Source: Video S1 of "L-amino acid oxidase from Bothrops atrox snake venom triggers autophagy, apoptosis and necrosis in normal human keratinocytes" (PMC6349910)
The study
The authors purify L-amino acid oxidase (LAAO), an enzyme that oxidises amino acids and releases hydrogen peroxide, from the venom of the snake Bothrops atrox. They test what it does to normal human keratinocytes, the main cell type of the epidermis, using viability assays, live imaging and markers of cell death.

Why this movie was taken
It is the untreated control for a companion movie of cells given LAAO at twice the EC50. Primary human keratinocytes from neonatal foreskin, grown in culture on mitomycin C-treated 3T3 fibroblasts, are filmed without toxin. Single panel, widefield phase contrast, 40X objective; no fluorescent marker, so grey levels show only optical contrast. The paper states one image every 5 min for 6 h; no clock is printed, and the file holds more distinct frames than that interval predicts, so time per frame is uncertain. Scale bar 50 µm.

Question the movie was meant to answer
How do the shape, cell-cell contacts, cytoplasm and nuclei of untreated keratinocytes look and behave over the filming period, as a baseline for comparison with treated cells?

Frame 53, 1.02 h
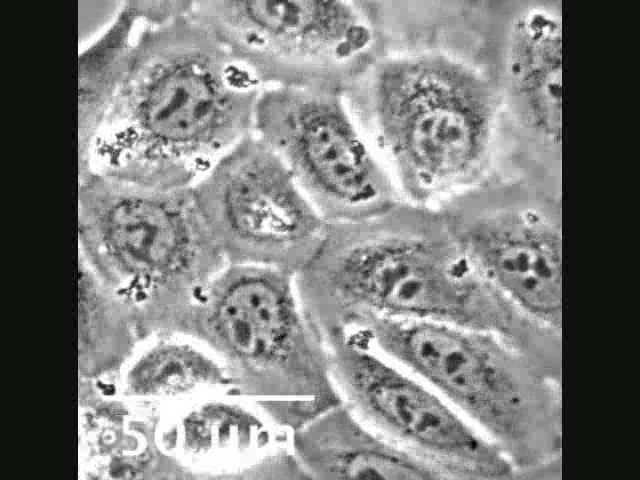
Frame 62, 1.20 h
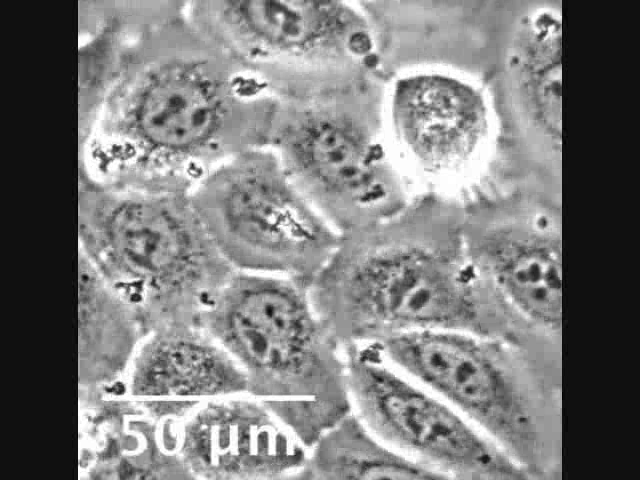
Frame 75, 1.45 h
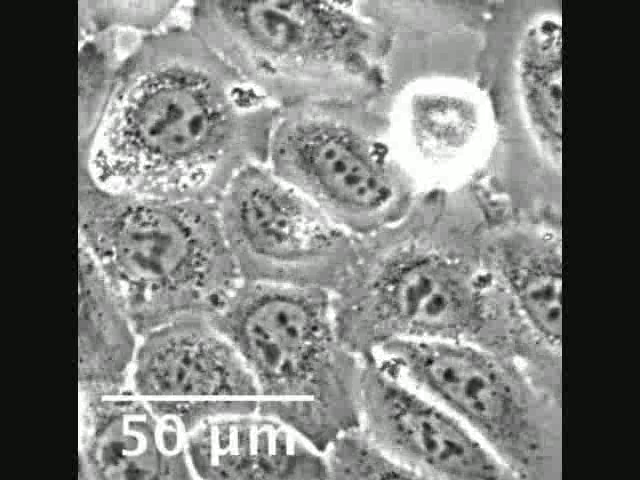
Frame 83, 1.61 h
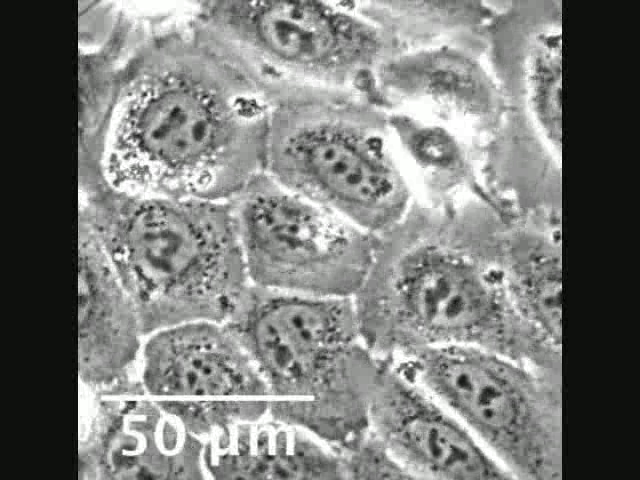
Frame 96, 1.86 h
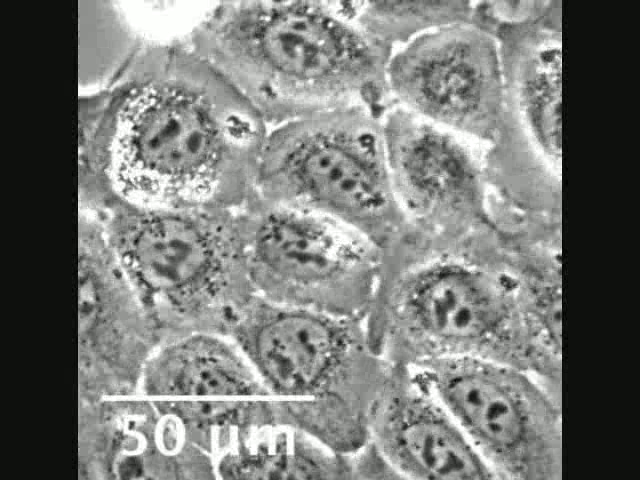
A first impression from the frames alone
One untreated keratinocyte fills with refractile vesicles over hours while its nucleus stays intact. Seen: bright vesicles first thicken along one side (about 1.2-1.6 h), then encircle the nucleus, and by 6 h stand out as many separate round bodies. The cell stays spread, does not divide, remodels its shape, and keeps its nucleus and nucleoli. Nearby cells do not follow. Notes report similar filling in the LAAO-treated companion, so this looks like a spontaneous single-cell version of one part of the toxic phenotype. Inference: lipid droplets, swollen lysosomes or macropinosomes reflecting stress, cargo load or early differentiation. Part of the step near 1.45 h is focus.

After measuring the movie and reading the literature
One untreated skin cell gathers bright vesicles
In an untreated sheet of human skin cells, 1 of 14 cells counted at 6 hours was packed with bright, micron-sized bodies around a healthy-looking nucleus; it had built them up over hours, and what they are is untested.

What cannot be tested comes first: there is no z-stack, dye or cell-state marker, and only one control movie. Cause, organelle and frequency therefore stay open.

The movie shows an untreated, dividing sheet of human keratinocytes. At 6 h, 1 of 14 interphase cells counted is packed with bright bodies around its nucleus: 33 strong spots per 10,000 pixels, against 12 in the next richest cell and 0-8 in the rest. The file's 309 frames reduce to 73 distinct images, exactly one every 5 min for 6 h.

I followed this cell and its neighbours by their nuclei. Its strong-spot density rose from about 10 in the first hour to 34 at 4 h, then levelled off. Its excess over three neighbours doubled, and the trend remained after allowing for image sharpness. The first reader's account needs correcting. The cell was already richest of those tracked before frame 53. The surge near 1.45 h follows a defocus of the whole field, and two of three neighbours show an equal step. The neighbours are not flat: one drifts upward and another briefly reaches a density of 10. The bodies do not widen, so they multiply or become better resolved.

I favour ordinary variation: a stressed, ageing or early-differentiating cell storing or degrading material. Senescent keratinocytes with a great number of vesicles under phase contrast are in print, and lipid droplets form as keratinocytes differentiate. Against simple senescence, these cultures were at passages 3-6. The cell also carries debris, and a second clump reaches its nuclear edge and fades at about 2-2.6 h; but filling came first, and a neighbour beside a clump does not fill. A local change in cell height remains possible.

A link with the toxic response is not supported beyond looks. In the LAAO movie, 9 of 12 measured cells have more strong spots near the nucleus by frame 130 and 12 of 12 by frame 160, although haloes inflate the latter. Those nuclei then shrink; here the nucleus and nucleoli persist for the 6 h filmed.

The paper shows this very cell in its Figure 4 control panels at 2, 4 and 6 h without comment, while Figure S4 lists vesicles as an LAAO event. The modest value is a caution: bright vesicles alone do not mark LAAO damage. What is new is only the time course of one cell of a known kind, so the score is low.

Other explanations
Rivals can overlap; percentages are not exclusive.
1. Focus or height change only (15%). For: the 60-85 min defocus affects the field, and N1 and N3 make the same early step. Against: the later rise is much larger in T than in its neighbours, lasts hours and stays after the sharpness control. A local height change needs a z-stack, which cannot be run.
2. Uptake of debris (25%). For: T carries a dark clump from the start, and a second clump reaches its nuclear edge at 115-140 min and fades by 150-160 min, as if engulfed or covered. Against: T was richest before that contact; N1 has a clump beside its nucleus and does not fill. One contact in one cell.
3. Macropinosomes (10%). For: phase-bright bodies. Against: width stays 1.1-1.25 µm with no growth to large vacuoles. No dextran test.
4. Spontaneous version of the LAAO response (8%). For: T's strong-spot density at 6 h (33) lies in the treated range at frame 160 (9-42). Against: treated nuclei shrink and gain haloes, and treated vesicles lie scattered as well as perinuclear; T shows neither in 6 h.
5. Compression or repeated frames: rejected as cause of the trend, which was measured on the 73 distinct images.

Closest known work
PMC4649843 (opened at keyword passages), nearest: in untreated normal human epidermal keratinocytes under phase contrast, the Figure 1c legend says that at late doublings most cells are larger and show some small vesicles, and a senescent cell is known by large size and a great number of vesicles; autophagy markers rise. Same: vesicle-rich untreated primary keratinocytes. Differs: late passage, still images. Left as new: only the hour-by-hour filling of one cell in an early-passage, dividing sheet.
PMC5578200 (opened at keyword passages): lipid droplets form as keratinocytes differentiate; Nile Red shows droplets in primary cells after 6 days with a plant extract. Same: candidate organelle. Differs: days, stained, treated populations.
PMC7486749 (opened at keywords; abstract): lipids accumulate in suspension-induced differentiation; the keyword search found no droplet imaging.
PMC4329815 (not opened; abstract): constitutive macropinocytosis in many cell types, large vacuoles when disturbed.

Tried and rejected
The clock worry: 73 distinct images fit 5 min for 6 h. The 1.45 h jump as true onset: rejected on the small-feature measure, as N1 and N3 make the same step when focus recovers. Vesicle swelling: not found. Second clump as the trigger: rejected as sole cause. Compact-component counting: falls in T as bodies merge, so not used. N5: dropped once it leaves the measured area. Faint-spot density in treated cells: barely rises before haloes form, so only the strong-spot threshold is used there. Positive control: strong spots do rise in treated cells that visibly fill, 4 of 12 reaching 22-27 at frame 130 from 0-6 at frame 1. Not runnable: z-stack, lipid, lysosome and dextran dyes, differentiation and senescence markers, a second control field.

